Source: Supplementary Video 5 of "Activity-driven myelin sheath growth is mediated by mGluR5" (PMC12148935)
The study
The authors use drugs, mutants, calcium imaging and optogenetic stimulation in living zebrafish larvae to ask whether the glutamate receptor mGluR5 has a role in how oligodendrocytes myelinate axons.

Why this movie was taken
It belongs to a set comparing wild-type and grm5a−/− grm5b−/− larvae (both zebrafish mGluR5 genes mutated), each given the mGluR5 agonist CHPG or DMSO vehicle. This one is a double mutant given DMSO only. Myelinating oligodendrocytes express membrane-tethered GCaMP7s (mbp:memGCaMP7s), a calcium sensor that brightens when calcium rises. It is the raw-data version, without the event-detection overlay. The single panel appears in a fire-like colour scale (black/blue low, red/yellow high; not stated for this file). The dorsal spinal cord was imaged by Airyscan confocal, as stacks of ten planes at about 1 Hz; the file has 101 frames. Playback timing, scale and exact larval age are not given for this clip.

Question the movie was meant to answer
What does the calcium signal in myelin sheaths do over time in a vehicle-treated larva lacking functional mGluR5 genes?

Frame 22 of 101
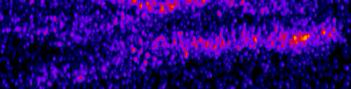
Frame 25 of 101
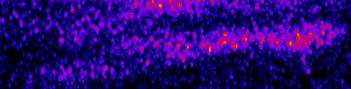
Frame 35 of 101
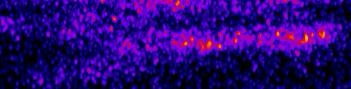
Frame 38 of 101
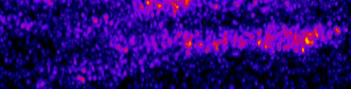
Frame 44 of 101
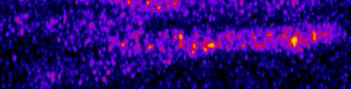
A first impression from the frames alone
Two-phase calcium rise: a slow ramp from one end, then an abrupt step led by the other half. The frames show a small gain at the brighter end and tip from about frame 22. It covers the whole sheath by about frame 44. A sudden step then takes the dimmer half, and a frame or two later the middle, to about twice their opening level between frames 52 and 55. The brighter end follows last. The slow phase leads at one end and the fast phase at the other, so one wave spreading from one source does not easily explain both. Inference: a slow load may bring the sheath to a threshold for regenerative store release or channel opening, with the most excitable part away from the first source. The alternative is two unrelated inputs that add. In either case the animal lacks functional mGluR5, so that receptor is not needed for the step.

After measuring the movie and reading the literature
Myelin calcium: slow wave, then opposite-side jump
In one calcium event in what looks like one myelin sheath of a fish lacking mGluR5, calcium crept up from one tip over about 30 frames and then jumped within one or two frames mainly in the other half; three other clips did not cleanly repeat it.

What cannot be tested comes first. The file is a projected, colour-coded clip at about 1 Hz, so sheath identity, the speed of the fast phase and the calcium source are all out of reach. Everything below rests on one event, and none of three other raw clips cleanly repeats it.

Within those limits the first reader's pattern is in the pixels. The right tip brightens by about 30% by frames 22-34 and then stays roughly level, while the left end climbs gradually to about 43% by frames 44-53. By frames 24-34 the tip has completed 69% of its rise and the left half 14%. The authors' AQuA2 overlay of the same event also starts at the right tip and spreads left.

At frame 54 the left half jumps by 0.76 of baseline, nearly four times its largest earlier fluctuation. The middle jumps by 0.35, the right bright spot marginally, the tip not detectably. A direct left-minus-right comparison changes sign between phases, on absolute and relative scales. The reader was wrong on two details: the middle does not double, and it does not measurably lag the left.

Lateral movement does not explain the jump: a 2 px displacement fakes at most 1.1 of 24 units, and top sheaths do not step. One measurement goes against a clean picture: the nearest stretch of the lower sheath steps by 5.3 units, just above its earlier maximum of 4.6. A depth shift remains untested.

One wave from one source does not fit. I favour a slow wave plus a second fast input in the far half. A threshold crossed by the slow load is possible, since the left was already rising, but the tip loaded first and did not detectably step. Two sheaths end to end are a serious rival: the jump falls off near x = 223, where another sheath joins, although both phases share one lane and the slow rise crosses without a break. In the mutant CHPG clip a similar late step proved to lie in a displaced lane, probably a neighbouring sheath.

The source paper partly has this. Fig. 4f plots the climb and step of this very event, and Supplementary Video 6 displays the tip-first spread. Figs 4 and 5, Extended Data Figs 6-8 and the passages read do not describe the reversal. That the event occurs in a mutant shows only that mGluR5 was not needed for it, which the paper's mutant data already imply. The likeliest precedents, Battefeld 2019 and Baraban 2018, could not be opened. It is a modest lead needing unprojected stacks and more sheaths.

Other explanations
(1) Two abutting or overlapping sheaths, about 25%. For: fall-off of the step near x = 223, close to where a lower sheath joins and a bright patch ends; a small gap in the AQuA2 mask near there; in the mutant CHPG clip the late step does sit in a displaced lane with a sharp edge. Against: no jump in centreline or width in the main clip, a continuous slow rise, and AQuA2 treats it as one event.
(2) First reader's threshold idea, a slow load triggering regenerative release or entry far from the first source, about 20%. For: the left half was already rising before the step (about +0.6 of background-subtracted baseline at its far end, frames 49-53). Against: the tip loaded first and most early on yet does not step detectably; no store or channel test; no second example.
(3) Movement or focus change, about 5%. For: the near lower sheath steps by 5.3 units and whole-frame registration gives 1.4 px. Against: top sheaths do not step, a 2 px lateral displacement fakes at most 1.1 of 24 units, and the signal decays over about 40 frames. A z shift is not excluded.
(4) Shared cue reaching several sheaths, about 5%. For: the upper-left sheath starts its own slow rise at about frames 54-56. Against: its change over the step window is within its earlier range; coincidence is possible.

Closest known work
Nearest opened: PMC12148935 (source): same event; two-phase trace plotted and tip-first spread displayed, neither described in the passages read. Left as new: only the measured reversal of the leading end between slow and fast phases, in 1 event.
PMC11151195 (opened by passages): calcium waves in mouse myelinating oligodendrocytes in organ culture, scored by frequency, duration, amplitude; no two-phase spatial analysis seen.
PMC10767123 (opened by passages): oligodendrocyte calcium promotes sheath extension; no such pattern seen.
PMC7438061 (opened by passages): local transients in cultured oligodendrocytes tested with store-entry and store-release blockers; relevant to source, not in sheaths.
Not opened: PMC6316190 (Battefeld 2019, transients and waves in internodes) and PMC5742537 (Baraban 2018, zebrafish sheath calcium) are not in the open collection; known only by title and citation, and the likeliest places for a prior example.

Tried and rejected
Field-wide brightness change, lateral drift and duplicate frames as the cause. A single wave with one onset order: rejected because left-minus-right reverses sign between phases. The middle lagging the left by 1-2 frames: not resolved. Mutant CHPG frame-80 step as a repeat: rejected, displaced lane. Per-position ramp-onset and step fits were unstable (onset pinned at the search edge; some steps negative) and not used. NMF split the sheath into components resembling the two halves, which leans towards the two-sheath or two-input readings but cannot tell them apart.

